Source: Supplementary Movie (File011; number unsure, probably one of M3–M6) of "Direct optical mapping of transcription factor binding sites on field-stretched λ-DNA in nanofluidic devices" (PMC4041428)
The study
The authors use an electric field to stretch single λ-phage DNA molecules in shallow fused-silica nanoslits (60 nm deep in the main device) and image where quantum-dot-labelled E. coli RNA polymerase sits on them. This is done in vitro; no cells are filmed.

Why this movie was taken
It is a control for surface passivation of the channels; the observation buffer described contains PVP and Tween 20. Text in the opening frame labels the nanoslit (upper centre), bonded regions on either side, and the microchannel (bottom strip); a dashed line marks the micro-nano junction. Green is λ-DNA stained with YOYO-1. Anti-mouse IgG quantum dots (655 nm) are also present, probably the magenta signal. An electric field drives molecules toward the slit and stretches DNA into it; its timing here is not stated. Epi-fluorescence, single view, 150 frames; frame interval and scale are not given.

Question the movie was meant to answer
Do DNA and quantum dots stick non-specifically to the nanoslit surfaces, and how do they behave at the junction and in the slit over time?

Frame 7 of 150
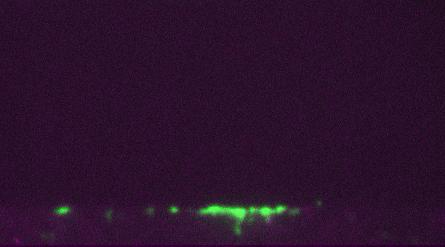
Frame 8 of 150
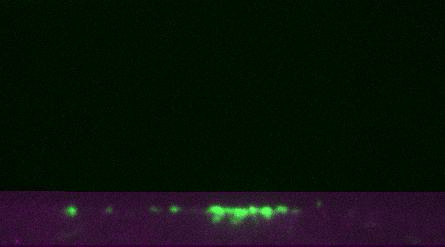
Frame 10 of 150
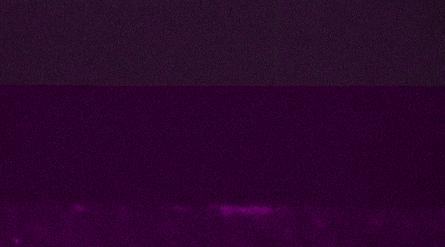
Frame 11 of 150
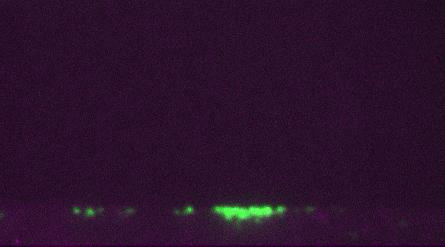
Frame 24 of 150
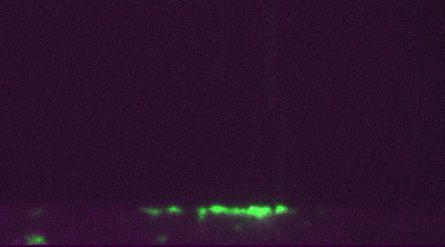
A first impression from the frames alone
One spot on the lip works as an entry gate for λ-DNA and draws coils from both directions. Seen: DNA repeatedly stands at the same place, displaced slightly toward the slit (clear at 43, 60, 64, 85, 86, 145, 147). My notes record threads there at 12-13, 44, 55, 64, 71, 85-87, 123, 136 and 148, about nine of roughly fifty crossings, although the site usually holds no DNA or a single coil while the crowd holds most of the DNA. Coils arrive from the crowd side and from beyond. One dim coil can be followed from far under the bonded side at about 103, through 107-115, to beside the site at 120, with a thread at 123. Established: entry is limited by an entropic barrier that a local field or a gentler geometry can lower. Inference: a small notch, chip or deeper patch in the etched edge focuses field and lets a coil's end advance before paying the full confinement cost. If so, a defect placed on purpose could speed loading of mapping devices.

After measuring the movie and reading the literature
One fixed spot lets DNA enter a nanoslit
In one movie, 11 of 70 detected DNA entries into a very shallow channel happened at one fixed sub-micrometre spot on its edge where little DNA waits, and quantum dots later settled at the same spot, which suggests, but does not prove, a small physical flaw in the edge.

Not tested, and not testable here: the edge was never imaged, there is one run of one slit, and no deliberate notch was compared. What follows separates what is seen from what is inferred.

λ-DNA coils carried along the microchannel pause on the lip of a 60 nm slit, and now and then one is pulled through as a faint thread lasting a frame or two. The first reader proposed that one spot near the far end of the mouth is a favoured gate. The observation holds.

Green spots return to x=317, row 203-205, about seven pixels on the slit side of the line where other coils sit. None of 510 isolated spots left of the crowd, nor 59 just beside the site, were displaced in this way. The position varies by about a pixel over the movie.

Of 70 detected crossings, 11 are here, against 0.3 expected from its share of waiting DNA. Counting spots instead of brightness, there are 11 crossings per 30 spot-frames here, 16 per 510 on the left (about twelve times fewer), and 2 per 104 for the neighbours on either side. Synthetic threads are recovered equally in the regions compared.

Coils come from both sides. In frames 63, 122, 135 and 143 a coil on the lip line has a bright arm at the spot. Attraction over distance is not shown: coils drift along the lip elsewhere too.

From about frame 112 a quantum-dot-coloured spot sits at the same point, often without DNA. Seven of the 11 crossings came earlier, so it is unlikely to be the cause. It is a small exception to the stated lack of sticking.

Several measurements weaken the case. Threads here are mostly faint: at the strictest threshold only 2 of 34 are at the spot, so shorter DNA entering there is a live rival. Five of 15 visits had no detected thread, and the link between visit and thread is modest (10 of 15 against 5.1 by chance, p=0.036). Two other columns, inside the crowd, have 15 and 7 crossings, at ordinary rates per DNA.

A fixed flaw in the edge remains the best reading (about 65%). Notch, deeper patch or unseen debris, and entropy or field, cannot be told apart. The other movies show no comparable queue.

The paper does not report it in the parts read or searched. The nearest work opened, on engineered nanofunnels (PMC5634460), lowers the entry field up to 30-fold by shaping the entrance. What is left as new is an accidental example competing with the rest of one wide edge.

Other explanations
1. Stuck quantum dot or debris that snags DNA: about 12%. For: magenta is held there from ~112, with a small excess earlier. Against: 7 of 11 crossings come before ~112 (7 in 104 usable frames, 4 in 40 after). Invisible debris is not excluded.
2. Shorter or dimmer DNA reaches this end and enters more easily: about 8%. For: site threads and coils arriving from the right are faint, and dim molecules inflate the per-DNA ratio. Against: per-spot rates do not use brightness and still give about 12x, and dim coils a few pixels away enter rarely (2 per 59, 0 per 45). Molecule length was not measured.
3. Low crowding: about 5%. Against: isolated coils left of the crowd and beside the site enter rarely.
4. Field or flow convergence near the side wall, no defect: about 7%. For: opposing drifts meet about there. Against: convergence should be broad; the setback spans a few pixels.
5. Detection, splice, drift or compression artefact: about 3%. Against: injections, excluded frames, negative controls.

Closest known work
Nearest opened: PMC5634460 (Zhou et al. 2017, nanofunnels; passages read). A purpose-made funnel entrance lowers the threshold field for DNA entry up to 30-fold and can hold molecules in the funnel; it cites gradient posts (Cao) and entropic traps in wide slits (Han and Craighead). Same: entrance shape sets the entry barrier. Differs: engineered, one entrance per channel. Left as new: an accidental spot on a wide slit that competes with the rest of the same edge, in one movie. Not opened (abstract openings only): PMC7600762 (inverted-pyramid nanopores, shaped inlets), PMC5899125 (DNA confined at nanofeatures by dielectrophoresis). Nine searches found no paper on an accidental entry spot; most classic papers in this field are outside the open collection, so absence is weak evidence.

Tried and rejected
Equal entry along the edge (rejected). Unequal detection (rejected by injection). Quantum dot as the sole cause (disfavoured by timing). Magenta as YOYO-1 bleed-through (rejected: present without green at 115-116, 131-132, 137). Unique hot spot (weakened: many crossings also at x≈254 and 281, at ordinary rates). Other movies as test (no comparable edge). Transient-peak counts in other movies were confounded by text and tethered DNA and were not used.

